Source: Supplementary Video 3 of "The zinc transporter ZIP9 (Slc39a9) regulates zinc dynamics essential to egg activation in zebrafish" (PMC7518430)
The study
The authors made a zebrafish strain mutant for ZIP9 (Slc39a9), a zinc transporter that is also a membrane androgen receptor. They compare wildtype and mutant females, eggs and larvae, and use zinc-sensitive dyes to follow zinc inside and outside eggs during activation.

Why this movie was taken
It is the wildtype example of the extracellular zinc recordings; a companion movie shows a zip9-/- egg. A mature egg arrested in meiosis II was stripped from an anaesthetised female and held in pre-activation buffer. The buffer was wicked away and a 15 µl drop of water containing 50 µM FluoZin-3 was added; the water activates the egg. Green is FluoZin-3, a zinc-specific dye that does not enter cells and so reports zinc in the medium. Single panel, one egg. Imaging started after the drop was added, one image every 2 s for about 10 min; the printed clock runs from 0:00:00.069 to 0:09:58.234. The file repeats many frames. Scale bar 200 µm.

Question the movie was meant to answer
Does the zinc signal in the medium around a wildtype egg change after activation, and if so when and where?

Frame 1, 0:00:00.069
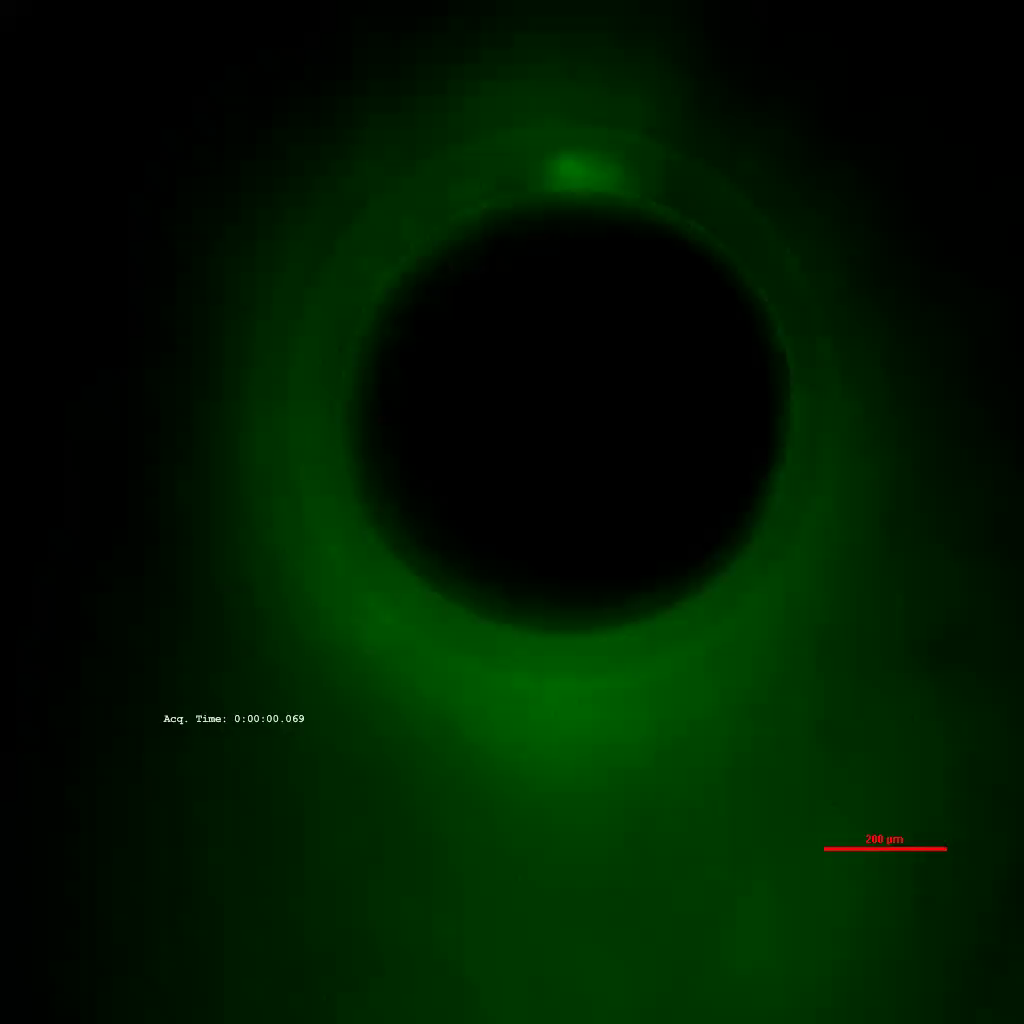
This is a single mature zebrafish egg, arrested in meiosis II, inside its protein coat, the chorion. Beneath the plasma membrane lie cortical granules, and in zebrafish water alone starts activation without sperm: a calcium wave crosses the egg, the granules fuse with the membrane, and their contents swell the space under the chorion so that it lifts away. In mammalian eggs, activation also expels zinc from cortical vesicles, and lowering internal zinc helps the egg leave meiotic arrest. The movie asks whether this wildtype egg does something similar; FluoZin-3, kept outside the cell, would brighten where zinc enters the medium.

The egg has just met the activating water, so this is an early time point rather than a true resting baseline. Its body, about 0.7 mm across, is dark, as expected if the membrane excludes the dye. The surrounding medium already glows unevenly, most strongly along one side, and a small brighter patch sits against the opposite surface. A faint outline roughly 100 µm outside the egg may be the chorion, which would mean it has begun to lift. The patch could be early local release, but residual zinc from handling fluid or uneven dye mixing would look the same; one frame cannot separate them.

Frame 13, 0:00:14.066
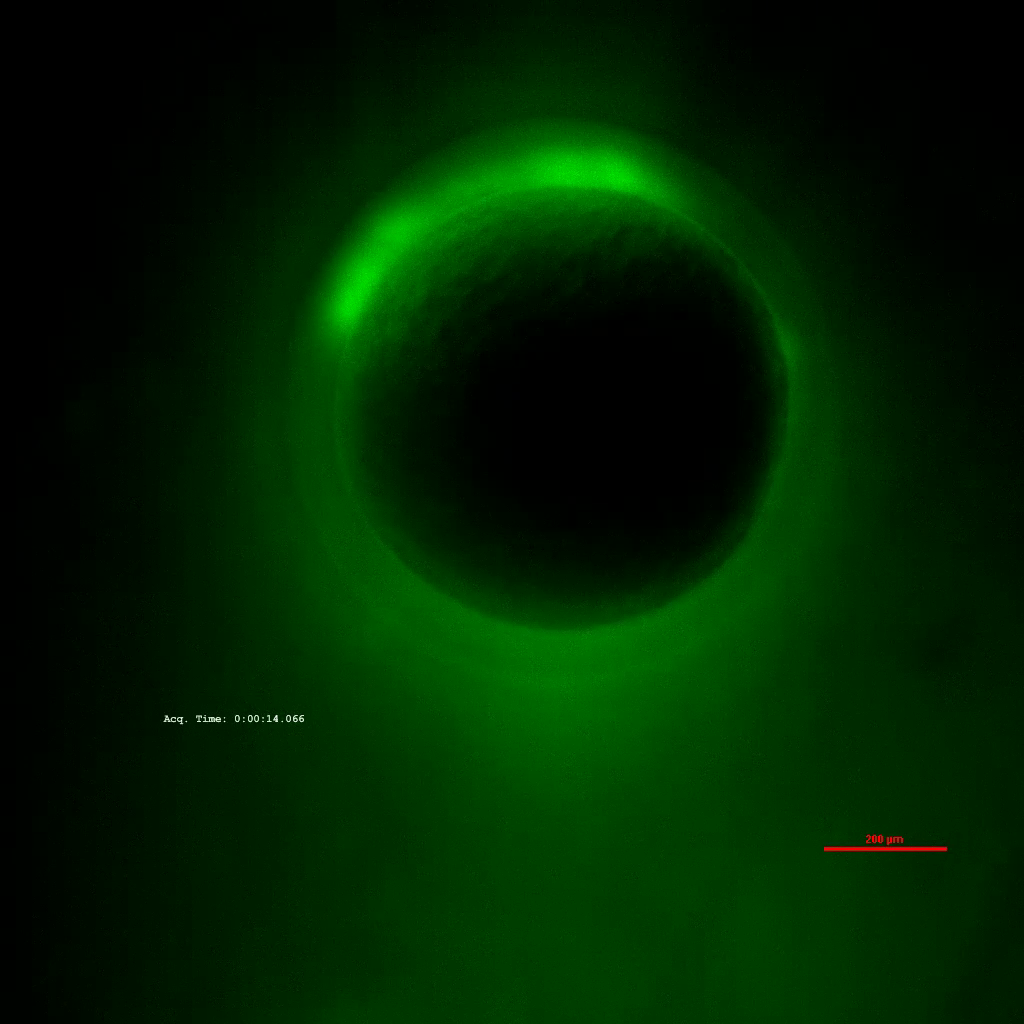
The egg is probably now releasing zinc from one part of its cortex. FluoZin-3 brightens at the original patch, and within the first 6 s a second, beaded cluster lights up further around the surface, with a tiny spot on the other flank. By 14 s the two main sites have grown and joined into an arc covering about a quarter of the circumference, while the distant medium barely changes. Separate foci that intensify in place and merge fit cortical granules fusing in groups, with zinc spreading between them. This makes leftover zinc a less likely explanation for the first patch, although dye reaching zinc already held under the chorion could look similar.

The rest of the egg brightens too, but far less: opposite the arc the signal beneath the outer outline rises by roughly 30%, most at the egg surface and hardly at all outside the outline. Dye seeping under the chorion or a weak release all round could both do this.

The signal stays mostly between the egg surface and the faint outer outline, so the chorion probably slows its escape. The glow over the nearby egg face is probably out-of-focus zinc above the membrane, not dye inside the cell. The egg's poles cannot be identified here, so a wave from the animal pole remains untested.

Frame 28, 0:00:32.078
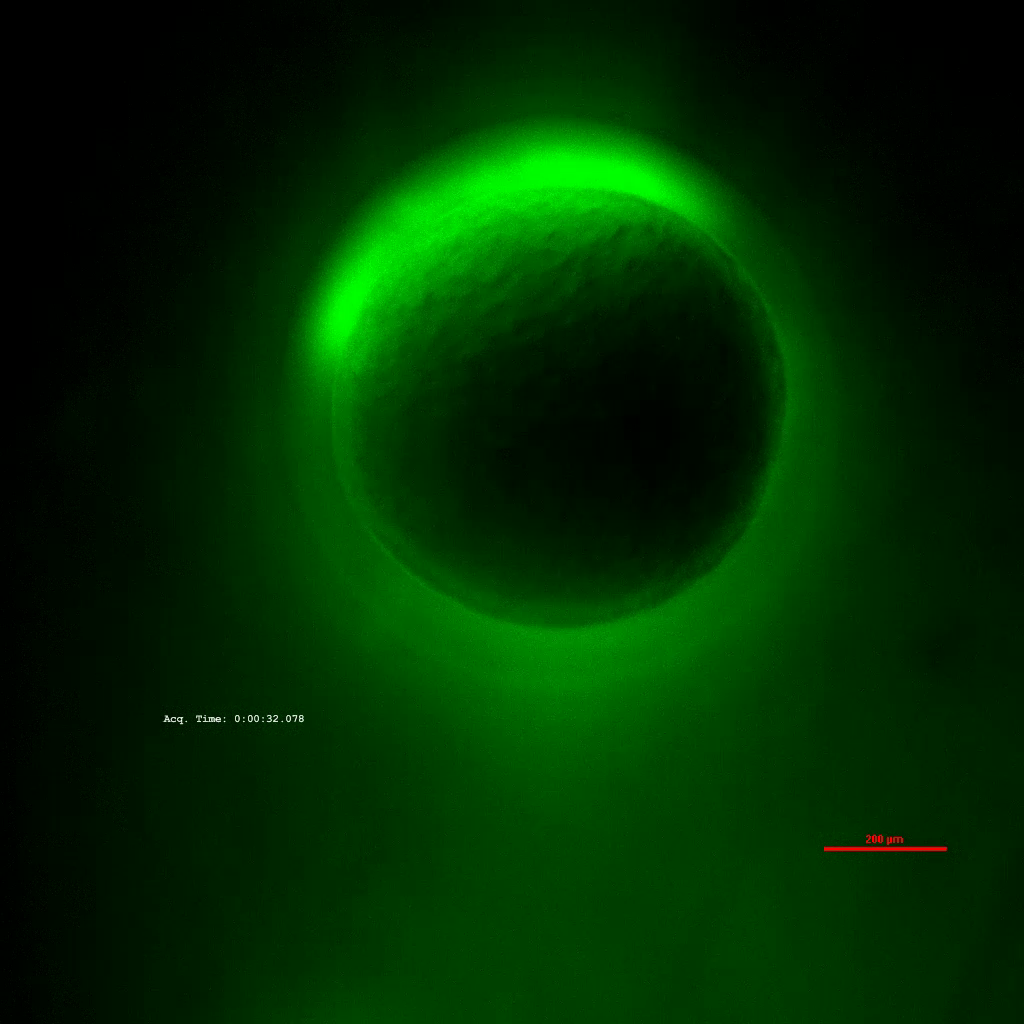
The egg keeps adding zinc to the same region of its surface, and the release has not yet swept around the cell. FluoZin-3 brightens steadily here, the dimmer stretch between the two main sites fills in, and the ends of the arc creep outward by less than about 100 µm in 18 s. Diffusion from local sources could explain that spread, so this interval shows no clear travelling wave of exocytosis. The faint spot on the other flank fades, as expected if a small release there stopped and dispersed.

The zinc remains concentrated beneath the outer outline, which has not visibly moved; the chorion, or secreted material that binds zinc, is probably holding it there. The glow now reaches further over the egg face and reveals a dimpled surface. These dimples may be sites of granule fusion, but the overlying zinc could simply be lighting up existing relief. Dye slowly entering pre-existing zinc under the chorion also remains possible.

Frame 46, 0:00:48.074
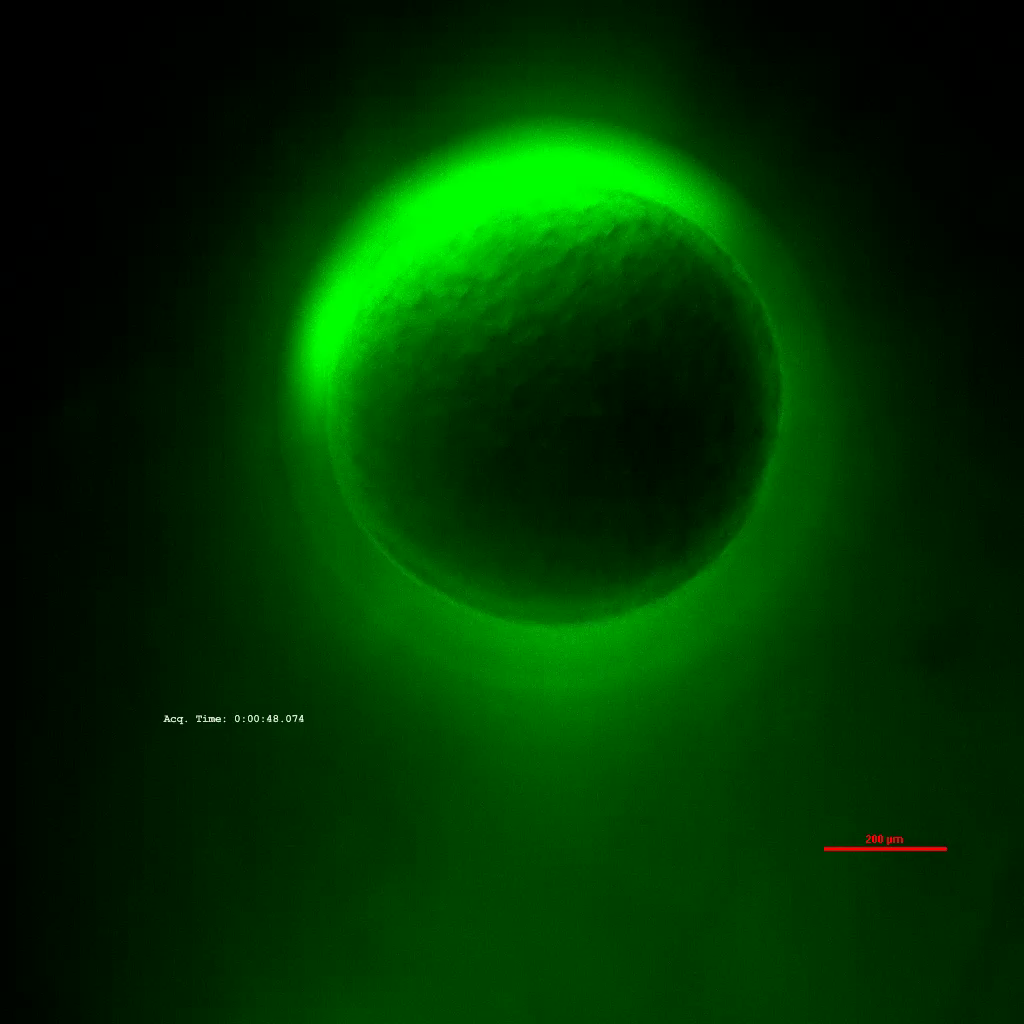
The egg is still loading zinc into the space over the same part of its cortex, and the separate foci are now one continuous source region covering about a third of the margin. FluoZin-3 in the formerly dimmer stretch catches up with and overtakes the second site, so that stretch has probably joined the release rather than only receiving zinc from its neighbours, though mixing between them would also fill it. The first site was already close to saturation when this interval began and the saturated area has since grown about fourfold, so the sites cannot be ranked by how much they release.

The arc's ends advance by no more than about 50 µm in 16 s, which diffusion can cover and which is slower than a cortical activation wave such as the 8.9 µm/s calcium wave measured in frog eggs (PMC8446563). The opposite side brightens only slightly. The outer outline stays in place and the signal still drops sharply there, supporting retention near the egg.

Zinc also spreads further over the egg face, where the dimples look more distinct; exocytosis could be roughening the membrane, but stronger lighting from above remains an equally good explanation.

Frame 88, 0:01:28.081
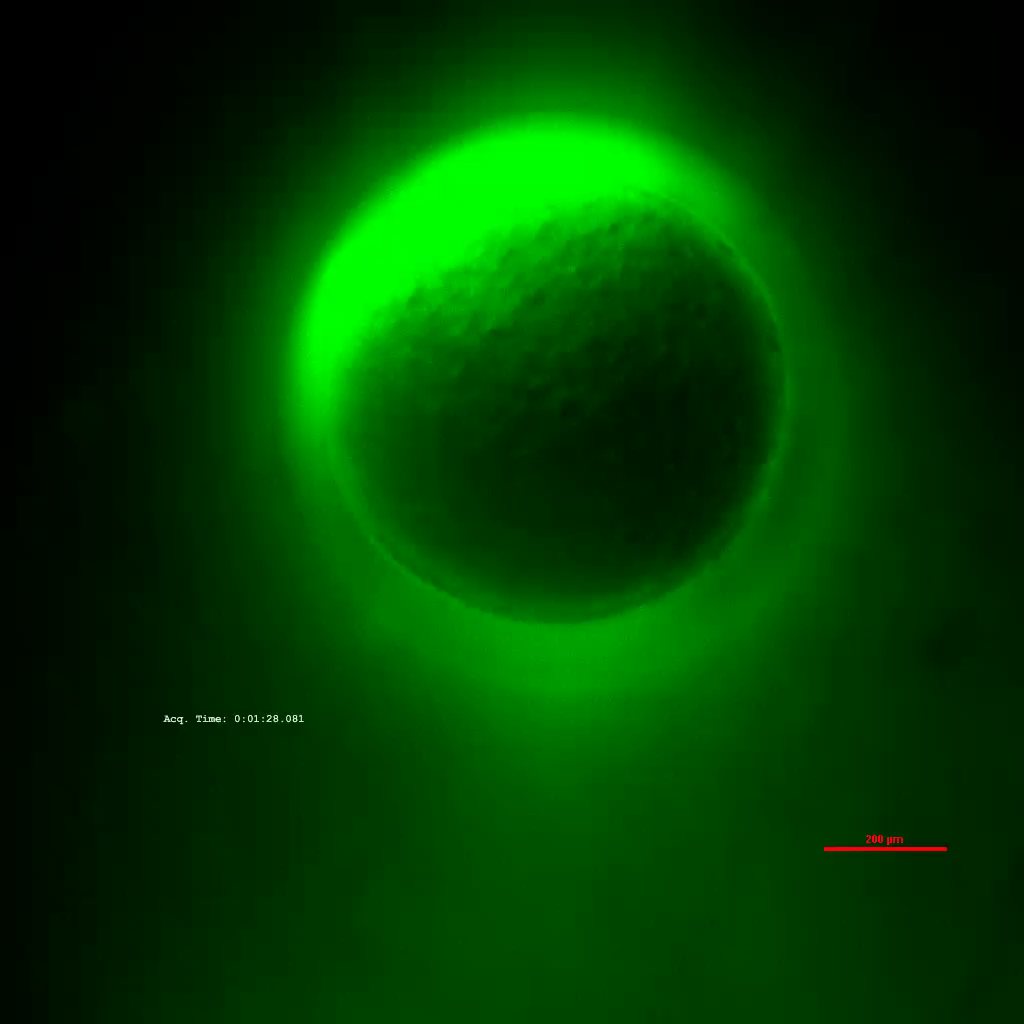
The egg is still building up zinc over the same side of its cortex, and after 88 s that side remains by far the dominant source. FluoZin-3 now saturates a thicker cap that extends inward over the egg face, while the cap's ends creep only a little further around. Growth looks greater early in the interval than in the last few seconds, so release may be slowing, but saturation could hide a continuing rise.

Dissolved zinc or zinc-bound dye could diffuse well over 100 µm in 40 s, so the persistent asymmetry suggests continued local supply, binding to secreted material, or both. On the opposite side, the space inside the outer outline brightens slightly and its edge becomes clearer, probably because some zinc is spreading around beneath the chorion. That outline has not measurably lifted.

Dimples are now visible nearer the centre of the egg face; advancing light from zinc above could explain them without new exocytosis. No sweeping wave is visible.

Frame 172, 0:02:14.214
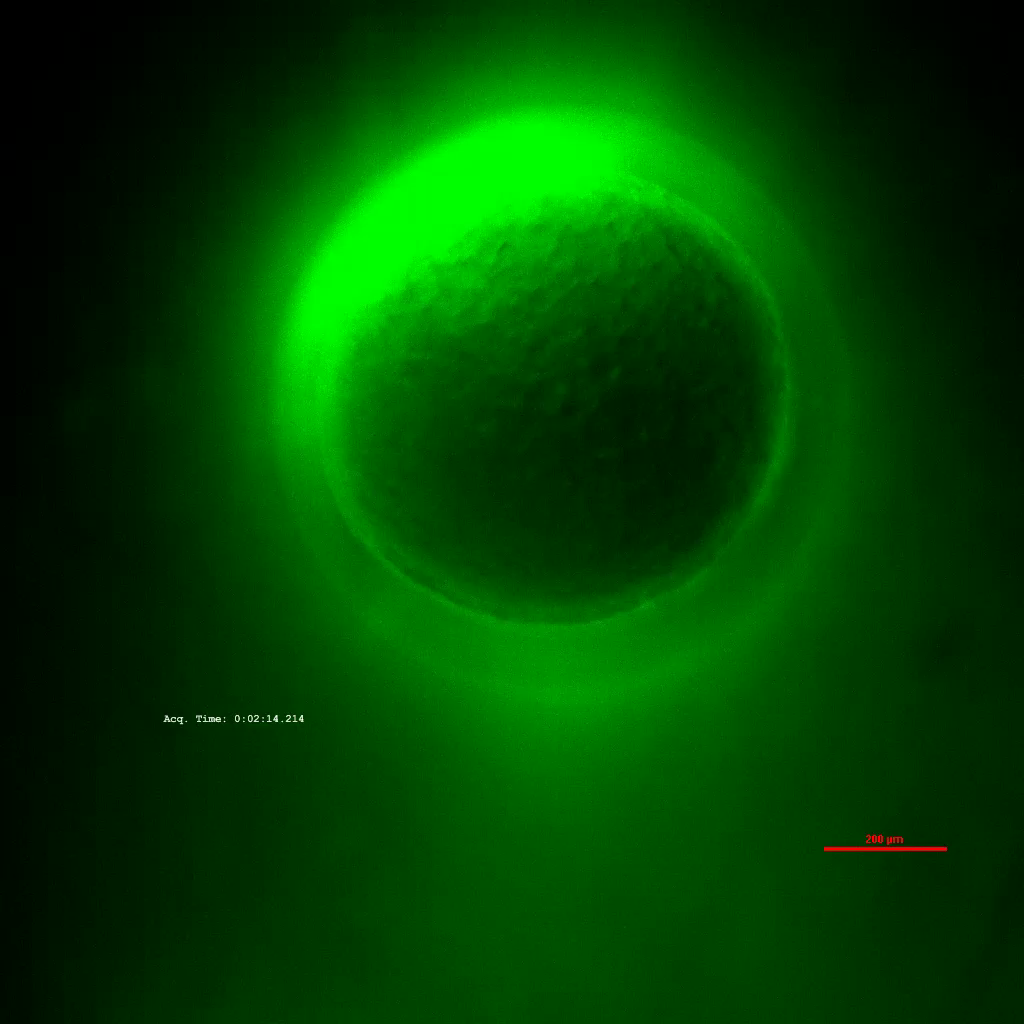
The egg's coat begins to lift as its main zinc source passes its peak. The chorion becomes a distinct ring around most of the egg, supporting the earlier identification, and widens by about 35 µm in diameter, so its edge sits roughly 15–20 µm further out on most sides. Secreted material drawing water into the space beneath the coat would explain this, although glare blurs the edge beside the cap.

The source is probably weakening. The area saturated by FluoZin-3 stops growing at about 1:40 and is roughly a tenth smaller by 2:14; one end of the cap draws back, so clearance there now exceeds supply, while the rest remains saturated and unreadable. Opposite the cap, the space beneath the chorion dims by about a tenth, suggesting dilution or leakage rather than new release there.

Fine specks appear along the previously smooth flank and the opposite margin, and the rim there becomes rougher. The clearest early speck stays in place for tens of seconds instead of flashing, while the zinc around it falls. That favours lasting membrane relief, or zinc bound to secreted material, coming into sharper focus, although small scattered granule fusions cannot be ruled out. No ordered wave is visible.

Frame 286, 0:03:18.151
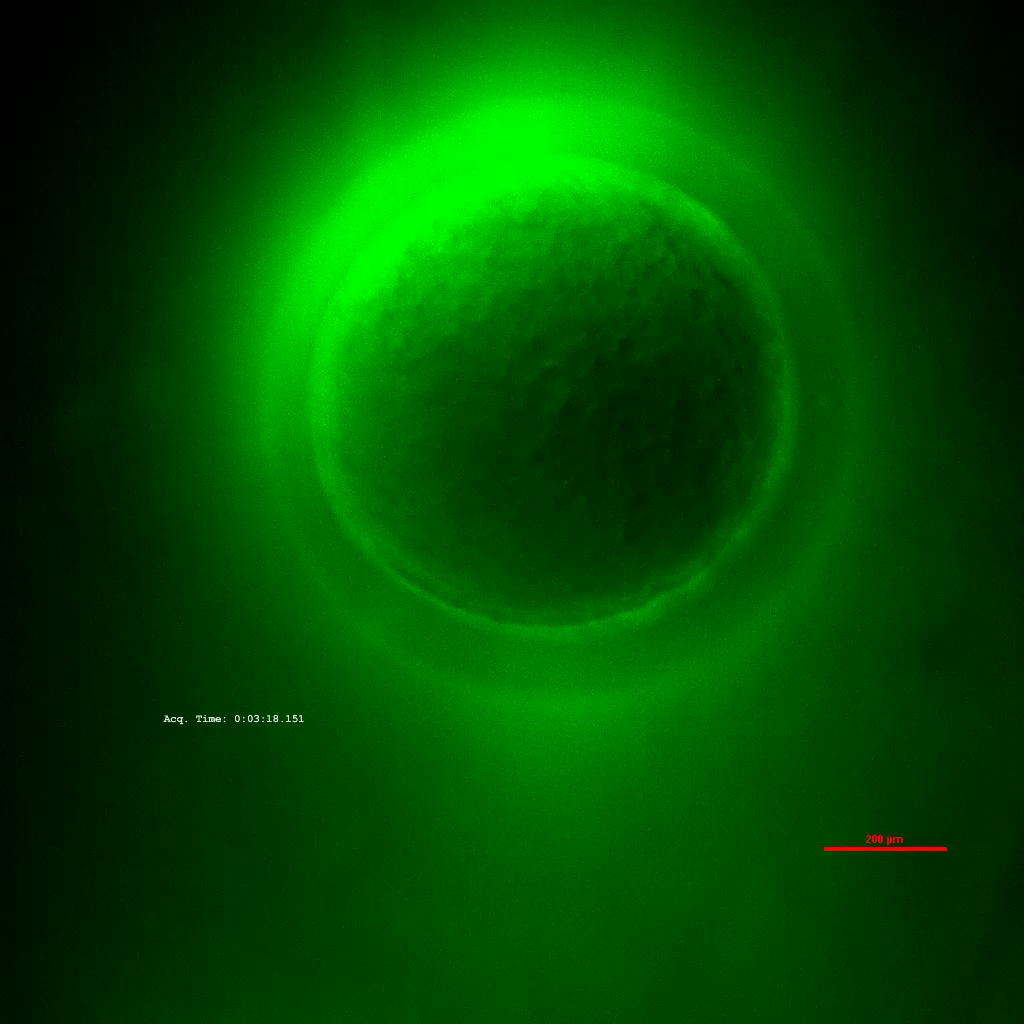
The egg's original release site is now clearly losing zinc faster than it supplies it. The saturated FluoZin-3 cap shrinks steadily through this minute, first at the end along the flank and then within its thickness, until the egg margin shows through it; by 3:18 its saturated area is less than half that at 2:14. Meanwhile the glow beyond the chorion near the cap broadens and brightens, so zinc is probably leaking out and the chorion only slows its escape. Opposite the cap, the space beneath the chorion keeps dimming.

Most of the rim specks hold their places and become part of a nearly continuous, beaded bright line around the egg. Their persistence fits surface relief or zinc bound to secreted material at the membrane, and I see no new wave of release. The dimples on the dark part of the face keep their contrast, so the membrane there shows no sign of smoothing.

The chorion sits about 20 µm further out on most sides, so lifting continues at the same pace. The egg outline also widens by perhaps 10 µm, so rounding of the cell or a focus shift could contribute to these changes.

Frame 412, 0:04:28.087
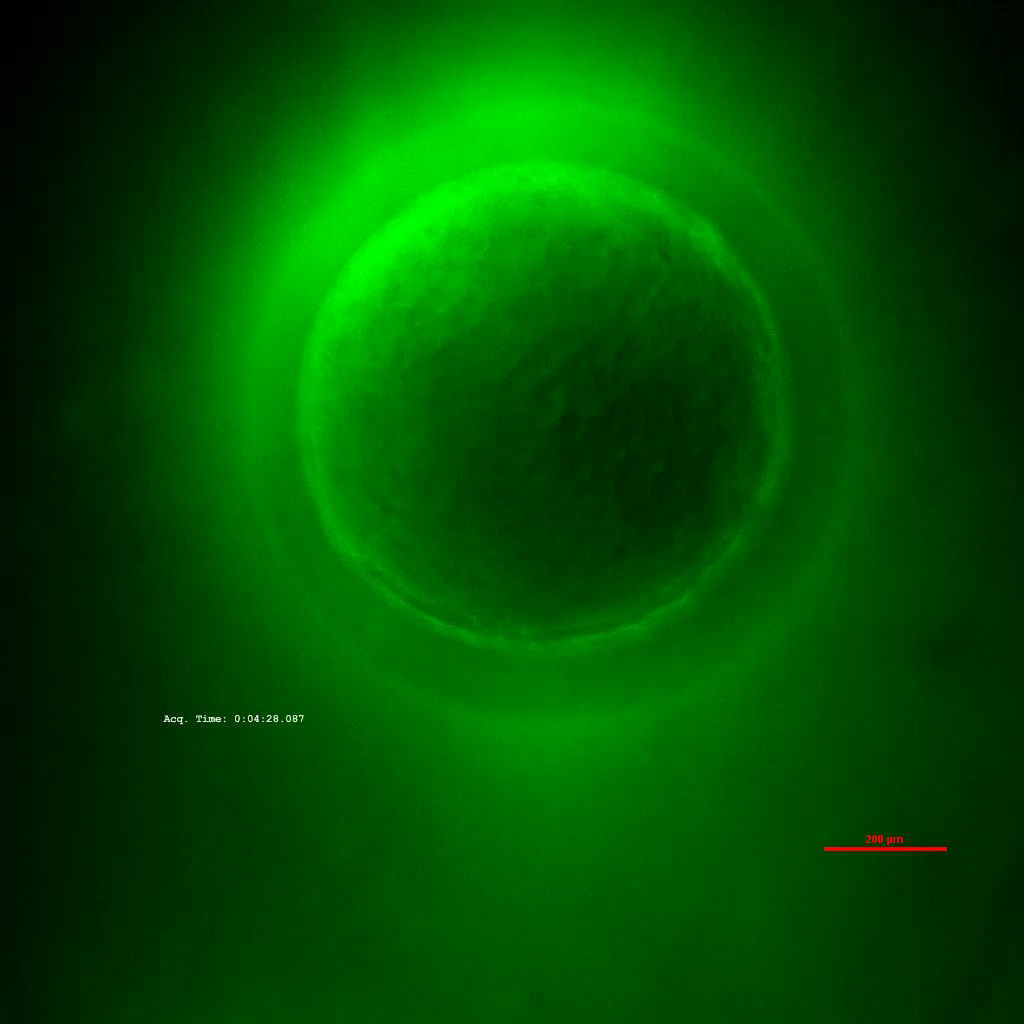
The egg's original source region has largely run down, so clearance now clearly outpaces any remaining release. The saturated FluoZin-3 cap breaks up mainly in the first half of this interval, leaving the egg margin visible all the way round. What remains is a bright band along the same stretch of surface, a slightly dimmer gap outside it, and a broad halo reaching beyond the chorion. That layering suggests that dissolved zinc is escaping while another fraction stays at the surface, perhaps bound to secreted material, though a weak continuing release could also maintain the band.

The egg and its chorion move together by about 25–30 µm, away from the cap and toward one flank, so this is not the cell sliding within its coat. On that side the chorion's edge sits about 45 µm further out, while the opposite edge stays put or draws in slightly. The coat's diameter grows by only about 35 µm, so lifting continues but part of the shift is movement of the whole egg, perhaps because the swelling coat pushes against something on the other side.

The distinct dimples persist. The rim looks doubled on the far margin and one flank, which could be cortical reshaping or tilt. I see no new release site.

